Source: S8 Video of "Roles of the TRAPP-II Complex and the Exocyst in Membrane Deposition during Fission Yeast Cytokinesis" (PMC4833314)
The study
The authors use live-cell fluorescence imaging and electron microscopy in Schizosaccharomyces pombe to ask where and when membrane is added and retrieved during cytokinesis, and which transport and tethering factors are involved.

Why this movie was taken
It follows Ypt3, the fission yeast Rab11 GTPase, used here as a label for secretory vesicles/compartments, in cells at different stages of division. Ypt3 carries mEGFP (green). Rlc1-tdTomato (red), the myosin regulatory light chain, marks the contractile ring and so the cytokinesis stage. No mutation or drug treatment is mentioned and no region was photobleached. Two fields are stacked, top and bottom; in each, the columns appear to be Ypt3 (left, grey), Rlc1 (middle, grey) and merge (right). Spinning disk confocal, middle focal plane only. Ypt3 was imaged every 0.5 s and Rlc1 only every 60 s, for 2 min (printed clock 0.0 to 119.0 s). Playback 6 frames per second. No scale bar is visible.

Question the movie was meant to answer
How does the Ypt3 signal behave over time, where in the cell, and does this differ between cells at different stages of cytokinesis?

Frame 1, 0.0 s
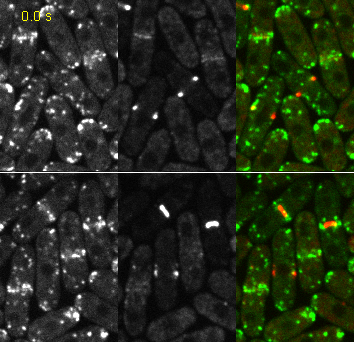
Dividing fission yeast must build new plasma membrane across the cell middle while the actomyosin ring constricts and the septum wall grows in behind it. Ypt3, the Rab11 GTPase, rides on trans-Golgi/endosomal compartments and secretory vesicles, which in other work travel along actin cables with myosin V and are tethered by TRAPP-II along the furrow and by the exocyst mainly at its rim (PMC12574955). The movie asks where these carriers go at each stage of division, and how long they stay; this still cannot show motion.

Several stages are present. In three cells the ring, cut by the middle plane, appears as two Rlc1 spots at opposite sides of the cortex, so it has barely constricted, if at all. Nuclei, seen as dark areas, order these cells: one has a round nucleus at mid-cell, one an elongated nucleus (probably anaphase), and one two nuclei toward its ends. Their Ypt3 is mostly scattered puncta, though the elongated-nucleus cell has a bright patch at one side of its ring. Two cells carry a compact Rlc1 bar about half as wide as the early rings, probably a ring well into constriction, with Ypt3 concentrated around it, notably toward the cell sides. Others have only a faint Rlc1 line or almost none, yet Ypt3 spans the full division plane, suggesting that delivery outlasts the ring. Cells without a ring or septum mostly gather Ypt3 at their tips, where interphase growth occurs.

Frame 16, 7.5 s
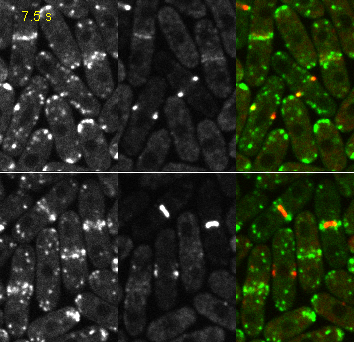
Ypt3 carriers now separate by how long they stay put, but the difference is one of degree. Some cytoplasmic specks come and go within a second, which fits carriers moving along actin cables or drifting through the focal plane. Many others stay recognisable: roughly three quarters still have a punctum in almost the same place 2 s later, so these are probably slower trans-Golgi or endosomal compartments. Ypt3 at the division planes and interphase tips holds its place for the whole 7.5 s, although its individual spots shift. Such a pool could be vesicles held at the membrane by tethers, or steady replacement of carriers that fuse; the movie cannot yet tell these apart.

In the late-stage cell with a faint Rlc1 line, Ypt3 goes from loose clusters to a smoother band across the septum plane, so carriers probably spread along or settle onto the new membrane. In one early-ring cell, the elongated patch shrinks within about 4 s to a compact spot that stays at one side of the ring, while the opposite side gains no matching accumulation. Rlc1 was not re-imaged, so its stillness says nothing about constriction.

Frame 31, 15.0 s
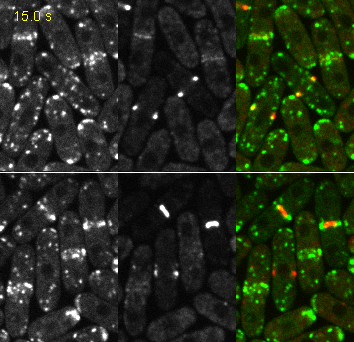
The division-plane Ypt3 pool keeps its position while its contents are reshuffled, so it looks like a dynamic store of carriers rather than a coat settling onto the new membrane. In the late-stage cell with the smooth band, Ypt3 breaks up again into clustered puncta across the septum plane by 15 s. This corrects my earlier suggestion that carriers were spreading onto the membrane; smooth and clumped are probably passing states. In the other cell with a faint Rlc1 line, puncta briefly align into a streak off the plane near 12.5 s, then scatter again without leaving the division zone.

In the early-ring cell, the Ypt3 patch lengthens along the cortex at about 9-10 s and then recompacts, so its earlier shrinkage was not a lasting loss. Puncta also reach the opposite side of this ring, overlapping its Rlc1 spot by 12-14 s, at about half the patch's signal, so an unconstricted ring can hold carriers at both sides, unequally. Two other changes happen in the binucleate early-ring cell: Ypt3 comes to overlap both Rlc1 spots from about 6 s, and a short streak begins to gather between them at about 14 s. The interphase tip caps persist. Individual fusions cannot be identified, so tethering and continual replacement both remain possible.

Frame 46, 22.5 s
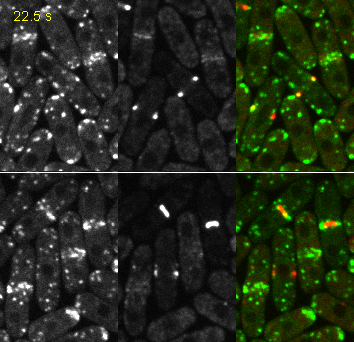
Carriers keep gathering at the division planes of late-stage cells, and one pool tightens without dispersing. In the late-stage cell of the upper field that had loose puncta around its faint Rlc1 line, Ypt3 draws into a narrower, slanted band. Carriers may be docking closer to the septum membrane, though the previous note shows such packing can reverse. The broad pools of the lower-field cells without a clear ring rearrange but do not narrow.

Early-ring cells hold carriers at the ring more than I first thought. In the binucleate one, Ypt3 overlaps both Rlc1 spots throughout this interval, and a cluster between them is brightest at about 16-20 s, so a weak pool can reach across the plane while the ring still has its full width. In the cell with the compact patch, a dimmer row of puncta lies along the cortex at the opposite Rlc1 spot from 16 to 23 s. Carriers are probably retained near the ring before much membrane has been added.

Not all cytoplasmic Ypt3 is fast: in one interphase cell a bright punctum behind the tip barely moves for 7.5 s, probably a larger trans-Golgi or endosomal compartment rather than a vesicle.

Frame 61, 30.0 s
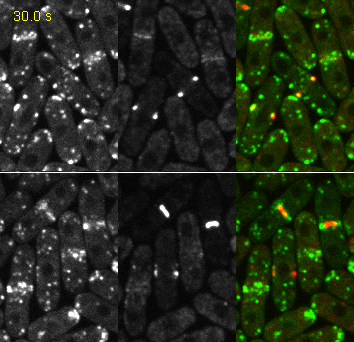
Tightening of a division-plane pool is again temporary, so packing is a poor guide to docking. The late-stage cell whose Ypt3 had drawn into a slanted band loosens by 30 s, while the other cell with a faint Rlc1 line now holds a compact, beaded band. Neither pool leaves the plane. In one cell with a compact Rlc1 bar, Ypt3 stays bright at one cell side but weakens across the rest of the plane, probably because carriers there fuse, move off or leave focus.

The early-ring cell with the bright patch shows a stronger punctum at its opposite Rlc1 spot at 28-30 s, where puncta had come and gone earlier, so that site is filled repeatedly. In the binucleate early-ring cell both Rlc1 spots still carry Ypt3, but the cluster between them fades by about 30 s, so its first gathering across the plane was brief.

The slow interphase punctum holds until about 27.5 s, elongates along the cell, and at 30 s resolves into two spots close together. The compartment may be dividing, or two overlapping compartments may be separating.

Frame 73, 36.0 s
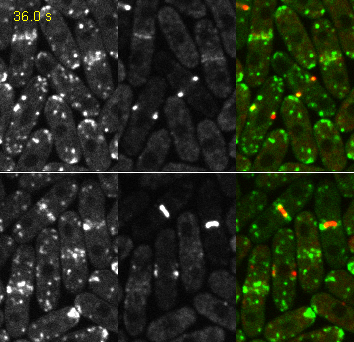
Carriers keep to the same sites as before, and the persistent ones now differ more clearly from passing ones. In the early-ring cell with the bright patch, the punctum at the opposite Rlc1 spot dims but remains through 36 s. In the binucleate early-ring cell, Ypt3 stays at one Rlc1 spot and begins to thin at the other, with no pool between them; the two sides of a ring are evidently supplied independently.

In one compact-bar cell, loose Ypt3 becomes distinct clusters near the bar's ends; in the other, the bright spot at one cell side holds while the rest of the plane stays dim. Delivery there is probably uneven around the edge of the division site.

Interphase tips remodel too. One cap extends into a more continuous arc after about 33 s, while in a neighbour a bright spot appears just behind the tip near 32 s and lingers, probably a larger compartment or a vesicle cluster. The slow mid-cell compartment that had appeared double closes up again, and one spot is left in nearly the same place by 36 s, so its doubling was not a lasting division.

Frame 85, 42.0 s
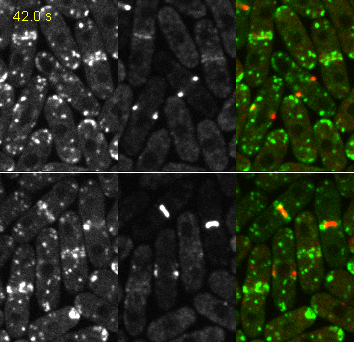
Carriers keep being exchanged at fixed sites, and the pool beside the early ring now proves changeable too. Between about 38 and 40 s its Ypt3 patch stretches along the cortex toward a neighbouring punctum, and by 41-42 s it is dimmer at the ring while that neighbour, lying toward the cell end, brightens. The patch could be splitting, shedding carriers or sliding off the ring along the cortex. The opposite Rlc1 spot loses its Ypt3 at about 38-39 s, and one side of the binucleate cell's ring empties as well, so ring-side sites in early cells are not permanently filled.

In the late-stage cell that loosened by 30 s, Ypt3 draws into a slightly narrower slanted band by 42 s. That repeat supports continual rearrangement within a retained pool. In the compact-bar cell with one bright side, that spot shrinks slightly but stays put. In the other, Ypt3 has become brighter on one side as the opposite side fades from its earlier lead, so sides can gain and lose carriers in turn.

The spot behind the interphase tip that appeared near 32 s is still there, which favours a larger compartment or a held cluster over a passing vesicle.

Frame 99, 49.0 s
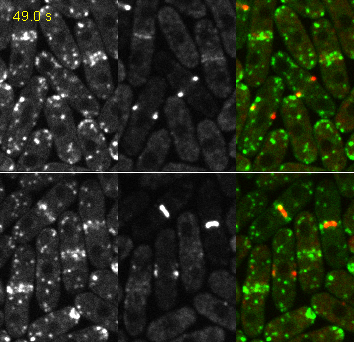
Carriers at the ring-bearing division planes remain unevenly placed around the edge, but the uneven stores loosen. In the compact-bar cell with one bright side, the Ypt3 spot breaks into smaller puncta from about 43 s, yet that side is still about twice as bright as the opposite side at 49 s. The large spot may have been a compartment or cluster that partly dispersed, fused or left focus. The other compact-bar cell keeps its stronger pool on one side.

In the early-ring cell, Ypt3 at the ring recovers somewhat by 49 s, but the neighbouring cluster toward the cell end is now the brightest part of the row, so much of the store lies beside the ring and not on it. The opposite Rlc1 spot is almost bare. A lower-field cell with little ring signal draws clumped Ypt3 into a narrower beaded band, again without leaving the plane.

Interphase tips turn over too: one continuous cap breaks into a dimmer, beaded arc, while the spot behind a neighbour's tip persists, now for about 17 s.

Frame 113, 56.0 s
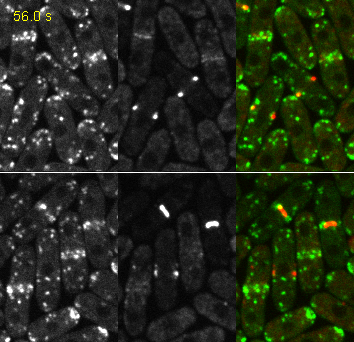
Carriers remain confined to the same division planes and growing tips, but their packing keeps changing. In the upper-field late-stage cell nearer the edge, Ypt3 resolves by about 51.5-52.5 s into a row of distinct puncta along the faint Rlc1 line, and the row persists to 56 s. This suggests vesicles or small clusters held at the septum plane, although turnover within the row cannot be excluded. In the compact-bar cell with one strong side, that side brightens again while the other stays dim, so whichever process favours it has not ended.

In the early-ring cell, the cluster just to one side of the ring elongates at about 52.5-53.5 s, then recompacts while staying brighter than the Ypt3 on the ring itself. The opposite Rlc1 spot, bare since about 39 s, regains Ypt3 by 56 s, so carriers return to the same ring site after leaving it.

The spot behind the interphase tip breaks into smaller puncta from about 51.5 s. This favours a cluster or compartment that disperses or fragments, though focus drift may contribute. A neighbour's mid-cell punctum barely moves, again unlike the fast carriers; it is the same slow compartment seen since the first seconds. Rlc1 has not been re-imaged.

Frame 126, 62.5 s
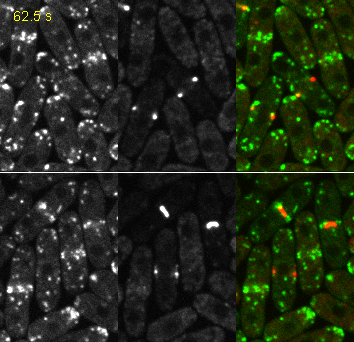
Rlc1 has now been re-imaged, and it gives the clearest evidence so far that carrier delivery outlasts the ring. In both upper-field late-stage cells, the faint Rlc1 line present through 60 s is lost as a line at the update: its excess over the cytoplasm falls to about 30-45%, leaving diffuse signal and a few specks, yet Ypt3 still spans the plane. The remaining myosin probably dispersed during the preceding minute, when Rlc1 was not sampled; a small focus shift could contribute, but bright rings nearby persist and cytoplasmic Rlc1 barely changes, so general bleaching is unlikely. Membrane delivery probably continues while the septum is finished or remodelled for cell separation.

The early rings remain two Rlc1 spots at nearly the same spacing, while both compact bars are about 8-10% shorter. Those rings are probably still constricting slowly, though a change this small is close to what the image can resolve. Beside one early ring, the Ypt3 patch stretches into a bent streak while a punctum stays at the opposite spot.

In the lower-field cell without a ring, Ypt3 loosens from aligned rows into scattered puncta around the plane, again without dispersing through the cell.

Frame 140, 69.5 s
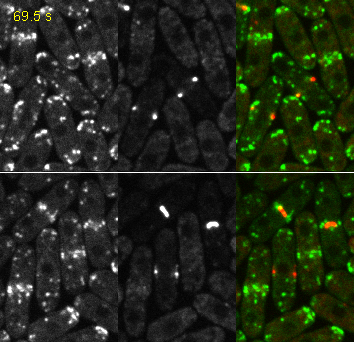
Late-stage division planes keep their Ypt3 carriers while each pool repacks independently. In the lower-field cell without a ring, scattered puncta line up into a narrow row by about 66 s and stay aligned to 69.5 s. Its neighbour's tight belt meanwhile loosens into clusters on either side of the plane. Because these pools change in opposite directions, a field-wide focus shift is an unlikely cause; local tethering, actin-based movement and carrier turnover are more plausible. In the upper-field late-stage cells, Ypt3 stays across the plane in clumps even though the Rlc1 line there is gone.

At the early ring, the larger patch compacts and then stretches again without leaving, while the opposite punctum dims by about 68.5 s, so the smaller site is less stable. Beside the plane of one compact-bar cell, a short Ypt3 rod holds for most of the interval and goes by about 70 s, probably an elongated endosomal compartment.

Interphase carriers reorganize too: separate puncta at one tip join into a nearly continuous cap by 65-66 s. The slow mid-cell punctum holds until 68.5 s, then appears double, possibly a compartment beginning to split.

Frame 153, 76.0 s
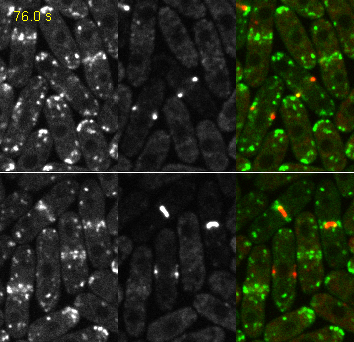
The Ypt3 store beside the early ring now breaks up more completely than before, which favours a cluster of vesicles or small compartments over one stable organelle. From 70.5 s the patch separates into several puncta, and by 76 s these form a dimmer row along the same cortex. The components stay near the ring side, so retention outlasts their packing. Loss of some carriers by fusion or focus drift is possible.

In the lower-field cell without a ring, the narrow row opens into two roughly parallel rows across the plane by about 73-74 s. Carriers are probably held on both faces of the septum, as expected if each daughter supplies its own new membrane. The upper-field late-stage cell again tightens its loose pool into a slanted band. In the compact-bar cell that had favoured one side from the start, the two sides become equal and then the opposite side takes the lead by about 76 s.

The slow mid-cell compartment finally moves. At 71.5-72.5 s it stretches into a rod pointing toward the tip; by 73 s the rod has pulled away, leaving a smaller spot behind, and by 76 s it lies nearly half a cell width closer to the tip. The compartment has probably split, sending a tubule tipward. Rlc1 was not re-imaged.

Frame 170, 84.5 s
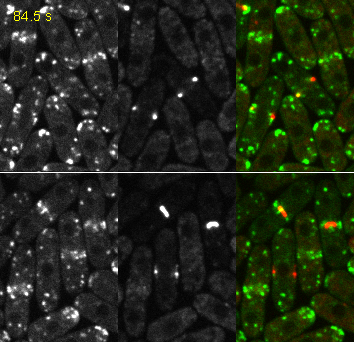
The early-ring cell again holds Ypt3 carriers on both sides of its division site, so its store is less one-sided than at the start. On the side that had broken into a row, puncta stay along the cortex and regroup into a compact cluster at the Rlc1 spot by 84.5 s, confirming that the break-up was not a lasting loss. On the opposite side, a chain of puncta lines the cortex at 77.5-81.5 s and then bunches near its Rlc1 spot. Carriers probably arrive along the cortex and are held near the ring before much constriction, although local recruitment or entry into focus could look the same.

In the lower-field cell without a ring, the two Ypt3 rows last to about 80 s and then merge into a more irregular single band, so the two-face arrangement is resolved only at times. The upper-field slanted band becomes distinct beads without leaving the plane. In the compact-bar cell whose bright side has switched, the new side keeps its lead.

The rod that left the slow interphase compartment turns and lies just behind the tip, keeping its rod form until about 82-84 s before rounding up near the tip cluster. A trans-Golgi or endosomal compartment has probably been delivered toward the growth site.

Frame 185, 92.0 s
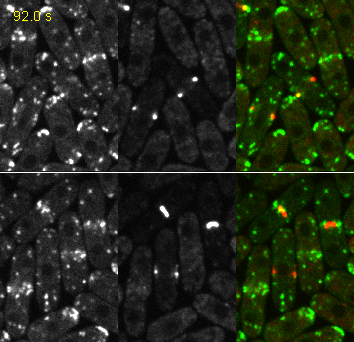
The carriers beside the early ring spread out again, so the compact cluster seen at 84.5 s was another passing arrangement. On that side, Ypt3 separates into puncta by about 87-88 s and is a dimmer row along the cortex by 92 s. The opposite side also becomes a loose chain. Both sides keep carriers near an unconstricted ring, but no pool crosses the plane.

In the upper-field late-stage cell with the slanted band, by contrast, beads close up from about 88 s into a nearly continuous line that persists to 92 s. Carriers are probably packed against the septum membrane, though this has reversed before.

Interphase tips reorganize similarly: puncta behind one tip gather into a line along its cortex by 89.5-92 s, and a neighbour's cap smooths into an arc. At the far end of the early-ring cell, Ypt3 forms short rods, probably elongated compartments or aligned vesicles. In the lower-field early-ring cell, puncta line up lengthwise near one end by 91-92 s, perhaps along an actin cable, which is unlabelled. Rlc1 was not re-imaged.

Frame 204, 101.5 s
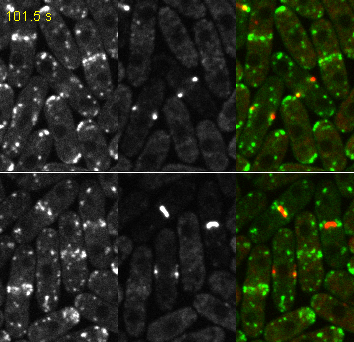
Late-stage division planes keep their carriers at the septum, and several pools pack more tightly. In the upper-field cell nearer the edge, clumps in roughly two rows collapse by about 97 s into a narrow line that lasts to 101.5 s. This pool also becomes lopsided, with one end now clearly brighter than the other, so even a plane-wide store can favour one side. The neighbour's slanted, beaded band has now stayed packed since about 88 s, so this arrangement can last well over 10 s, through stable tethering or balanced replacement. In the lower field, one ringless cell also tightens its pool while the other keeps distinct puncta across its plane.

The early-ring cell keeps puncta along both sides, but those opposite the original patch are dimmer by 101.5 s. The rods at its far end become rounder spots by about 95 s.

In one interphase cell, puncta join into smoother arcs at both tips. The lengthwise string in the lower-field early-ring cell barely advances, which weakens my suggestion of transport along an actin cable; it may be slow compartments.

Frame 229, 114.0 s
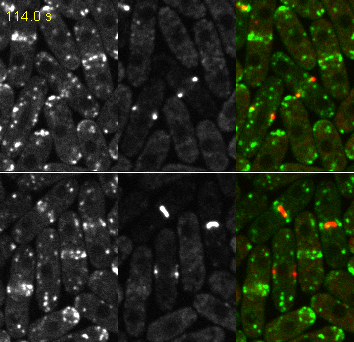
The binucleate early-ring cell may be starting to gather carriers across its division plane again. Puncta near one end dim, a thin Ypt3 streak lies along the cortex between an end and the ring at about 108 s, and puncta collect between the two Rlc1 spots, close to one of them, by 112-114 s. Carriers may be moving from the tip to the ring, though single puncta cannot be followed and focus drift could contribute. A similar gathering at about 14-30 s was somewhat stronger and faded, so this is probably another passing visit and not yet a stage change.

In the other upper-field early-ring cell, both sides now carry beaded rows along the cortex, so the dimming opposite the original patch was temporary.

Late-stage pools stay in place. The slanted band separates into beads by about 108 s, and a lower-field ringless pool tightens into a narrow band by 114 s. In the nearer-edge late-stage cell, Ypt3 stays concentrated at one end of the plane. In one compact-bar cell, Ypt3 sits at both sides of the bar with little between, probably marking delivery near the division-site edge.

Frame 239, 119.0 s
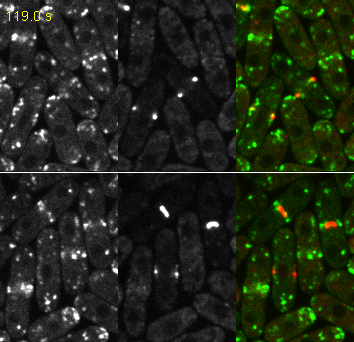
Carriers end the movie at the same sites, still being rearranged within them. In the binucleate early-ring cell, Ypt3 puncta stay between the two Rlc1 spots through 119 s but loosen, with more toward one spot, and remain weaker than late-stage pools.

In its early-ring neighbour, the row on the original side draws back into a brighter patch at the ring while puncta remain along the opposite side. In the late-stage cell with the slanted band, puncta lie off one side of the band: at about 114.5-115.5 s a short column extends from one end of it along the cell side, and by 117-119 s this has become a bright spot well away from the plane, while the band remains. Carriers there have probably left the pool, although arrival from another focal plane could look similar, so retention at the plane is not absolute. One interphase tip's flat cap spreads inward into a branched cluster by 115.5 s and stays there, probably compartments joining from behind the tip.

Across two minutes, Ypt3 favours scattered carriers or ring-side clusters early, and retained plane-wide pools that outlast the ring late. Tethered waiting and balanced replacement remain unseparated.

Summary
Dividing fission yeast deliver membrane to the cell middle as the actomyosin ring closes and the septum forms. Ypt3 (Rab11) marks secretory vesicles and trans-Golgi/endosomal compartments. Cytoplasmic Ypt3 mixed specks lasting a second or less with puncta that stayed put for many seconds; division-plane and interphase-tip pools kept their positions for all 119 s. One slow interphase compartment sat still for about 70 s, then stretched into a rod that moved to the tip. Early-ring cells had scattered puncta plus clusters at the ring. One held a bright patch at one ring side that partly slid off the ring from about 40 s and broke into a row by 76 s, while its other side filled and emptied repeatedly. Another, already binucleate, held Ypt3 at both ring sides from about 6 to 30 s and weakly gathered it between them at about 14-30 s and from 112 s. Compact-bar cells kept Ypt3 around a partly constricted ring, often stronger on one side; in each, the favoured side switched. Late-stage cells kept plane-wide pools that repeatedly loosened, beaded and tightened. In two of these the faint Rlc1 line was lost at the 60 s update, yet Ypt3 remained. The pools are probably maintained by tethering, replacement of fused carriers, or both.

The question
Partly answered. Ypt3 is mobile in the cytoplasm, though less uniformly fast than it first looks, and persistent but internally dynamic at division planes and growing tips. Its location differs with stage: scattered or beside the ring early, around the compact bar later, and across the plane when ring signal is faint or absent (0, 30 and 56 s). Frames after 60 s, such as 84.5 and 119 s, show the late pool outlasting the Rlc1 line. Stages are compared between a few different cells; none was followed through division. One focal plane, with vesicles too dense to track at the plane, prevents measuring arrival, dwell time or fusion. In a companion movie in which division-site Ypt3 was bleached, puncta returned to all three planes within 2-3 min but stayed well below the starting level, so some replacement does occur. Two Rlc1 images a minute apart show the compact bars about 8-10% shorter and the early rings unchanged, too little for a constriction rate.

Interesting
1. The faint late Rlc1 lines span nearly the cell width, unlike the compact bars, and fall to about 30-45% of their excess signal within a minute. Myosin may spread along the new septum membrane as the ring disassembles. The width and loss are clear, but the cause is uncertain. Frequent 3D Rlc1 imaging with a plasma-membrane marker would test it.

2. One ringless cell's Ypt3 formed two parallel rows at about 73-80 s. Each daughter may supply its own septum face. Confidence is moderate to low, because the rows later merged. Super-resolution imaging with a septum stain, or photobleaching one side, would test this.

3. Two early-ring cells held Ypt3 at both sides of the ring before visible constriction, unequally and with gaps. Local tethers may retain carriers before membrane growth, or larger endosomal compartments may simply visit. In other work TRAPP-II tethers vesicles along the furrow and the exocyst mainly at its rim (PMC12574955). The occupancy is clear in these cells, but not in the third, whose nucleus is still round and central, so it may begin as mitosis proceeds. Imaging many cells in 3D with exocyst and TRAPP-II markers, and in tether mutants, would distinguish these.

